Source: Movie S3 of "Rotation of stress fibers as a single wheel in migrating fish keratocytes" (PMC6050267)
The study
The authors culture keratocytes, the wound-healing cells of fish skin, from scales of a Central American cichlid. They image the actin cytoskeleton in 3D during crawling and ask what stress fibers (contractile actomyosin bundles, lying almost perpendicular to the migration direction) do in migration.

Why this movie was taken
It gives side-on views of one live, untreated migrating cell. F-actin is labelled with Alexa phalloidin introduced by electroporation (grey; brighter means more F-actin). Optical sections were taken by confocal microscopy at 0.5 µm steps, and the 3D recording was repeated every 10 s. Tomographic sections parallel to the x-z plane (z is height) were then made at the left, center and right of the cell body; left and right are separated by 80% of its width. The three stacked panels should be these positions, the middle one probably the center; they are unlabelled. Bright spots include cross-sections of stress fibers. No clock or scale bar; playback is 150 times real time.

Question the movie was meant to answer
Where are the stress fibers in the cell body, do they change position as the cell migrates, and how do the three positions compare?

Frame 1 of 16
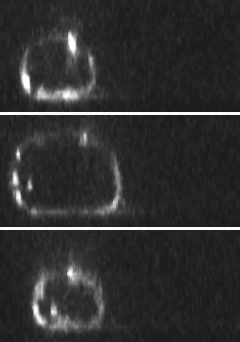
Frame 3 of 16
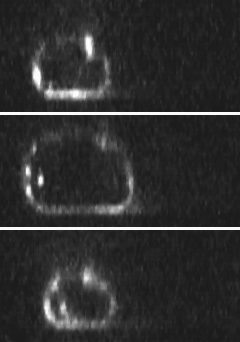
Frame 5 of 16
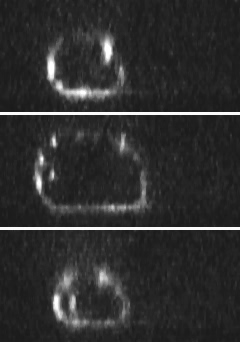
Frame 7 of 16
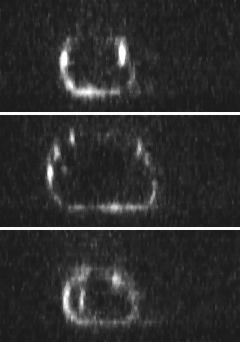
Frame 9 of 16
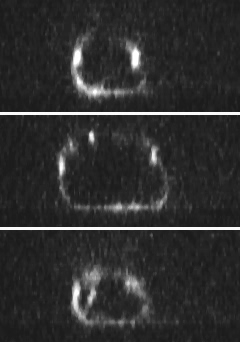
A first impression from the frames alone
The line joining opposite bundles turns about 60° while its length hardly changes, as if the bundles were fixed to one turning frame. Seen (rough measurement): in the bright flank the line from rear to front bundle goes from about 40° nose-up to level near frame 9 and about 20° nose-down at the end, while its length stays within about 5%. In the center the equivalent line turns about 55-57° and its length varies by under about 10%. The notes followed each spot separately and did not test whether opposite spots keep their distance. Inference: two bundles on opposite sides of the body hold their separation and turn by nearly the same angle in two sections, which is what a mechanically linked, nearly rigid drum would show. Uniform cortical flow over an almost circular dome could give the same chord, so this supports rigid turning without proving it.

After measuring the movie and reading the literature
Fibers turn together, but not strictly rigidly
In one crawling fish skin cell, actin bundles on opposite sides of the cell body keep almost the same distance while the line between them turns about 60 degrees; in the central slice neighbouring bundles turn at different rates, as marks on a belt sliding round a flat-bottomed shape would, but the flank slice fits a rigid wheel better.

The observation holds for 2 of 2 named pairs in one cell. In the flank section (the paper's Right) the line from rear to front bundle turned from 39° nose-up, through level at frame 9, to 22° nose-down, length CV 2.0%. In the center the equivalent line turned 56°, length CV 2.4%. Tracks were checked by overlay. Both results survive plausible z rescaling. A blurred third pair, using an inner spot, did not keep its length.

The interpretation, a nearly rigid turning frame, is only partly supported. What could not be tested comes first: there is no second cell in section, no core or membrane label, and no independent z calibration. Two sections could be tested, and they disagree.

In the center, with four trackable wall fibers, strict rigidity fails. Chords that should turn together turn at 3.4 to 6.9° per frame, far outside tracking error, at every z factor tried. Fibers sliding at one speed round the measured flat-bottomed outline fit better with equal parameters (0.96 against 1.82 px). When one fiber was hidden for frames 7-12, sliding predicted it better in 12 of 12 comparisons with free translation and 10 of 12 in a fixed frame, with one tie and one loss; these reuse four fibers at three z factors. A sliding belt gives this pair a near-constant chord anyway (CV 2.1%), so constancy is not evidence of a rigid link.

Several results go the other way. In the flank, rigid rotation fits better in all six comparisons, though with two fibers, saturated spots and an unresolved roof. In the center the sliding advantage reverses if the outline of frames 1-4 is used, and rigid wins some fixed-frame and inner-spot fits. Neighbouring fibers close or spread by about 5 px, which neither model explains. The cause, and whether cortex or whole cytoplasm carries the fibers, is untested.

The source paper reports rotation "as a single wheel" and equal angular velocity along each fiber in 12 cells; Fig. 2B shows this cell with one fiber arrowed. I found no fiber-to-fiber rigidity test in its text, supplement or Figs 1-3. A 2025 review by the first author says stress fibers outpace nucleus and membrane proteins, in a soft deforming body, which already argues against a single rigid drum; its primary paper could not be read. What remains new is a modest, one-cell refinement: in the center slice the wheel looks more like a tread, partly because geometry demands it. Sectioned recordings of more cells, with nucleus and membrane labelled, would decide.

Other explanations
Nearly rigid drum (about 30%). For: all 6 flank comparisons; 2 of 2 chord lengths with CV 2.0-2.4%; inner spot keeps distance to the top rear fiber, CV 2.3%, frames 1-7; rigid motion leaves only 1.8 px of 12.4 px static spread; Fig. 1E shows a nucleus filling much of the section in fixed cells, a plausible solid core (inference). Against: unequal chord rates, held-out errors, flat-bottomed outline that does not turn.
Deformable body with partly co-rotating interior (about 15%, overlaps both). For: inner spot moves at about 2.0 px/frame against 3.3-4.1 for center wall fibers over the first six frames; local strain. Against or limits: one faint spot, lost after frame 7.
Independent fibers with coincidental chords (below 5%). Against: similar tangential speeds, 3.0-3.6 px/frame, in 4 of 4 center wall fibers.
Display or z-scale artefact as cause of constancy (below 5%). Against: survives factors 0.8-1.2.

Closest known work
PMC6050267 (opened, source): same cell, stress fibers rotate as a single wheel, equal angular velocity along a fiber. Differs: no fiber-to-fiber rigidity test.
PMC12582641 (opened, 2025 review): nucleus, membrane proteins and stress fibers rotate, stress fibers fastest, with soft cell-body deformation proposed as drive. This already implies that the layers do not turn as one rigid body. Differs: in passages read, no comparison of fibers within one section. Its primary source (Okimura et al., Cell Rep Phys Sci 2025) was searched for, not found and not read; it could contain this.
Anderson 1996 and Svitkina 1997: rolling of beads, particles and nucleus; known only through these two papers.
Left as new: the chord measurement and the model comparison, in one cell.

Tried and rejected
Procrustes rigid fit on raw tracks: residual up to about 5 px against 29 px unrotated at frame 12; rigid is a good first approximation with systematic error.
z rescaling to rescue rigidity: upper length CV is lowest near 0.9, center low-front near 1.1; chord rates stay unequal.
First upper outline had spikes across the faint roof; refitted, same ranking, rigid better.
Alternative center outlines: frames 1-4 outline reverses the ranking; circle gives identical residuals for both models, as it must (control).
Inner center spot dropped after frame 7 because the tracker jumped.
Left-section pair too blurred to decide.

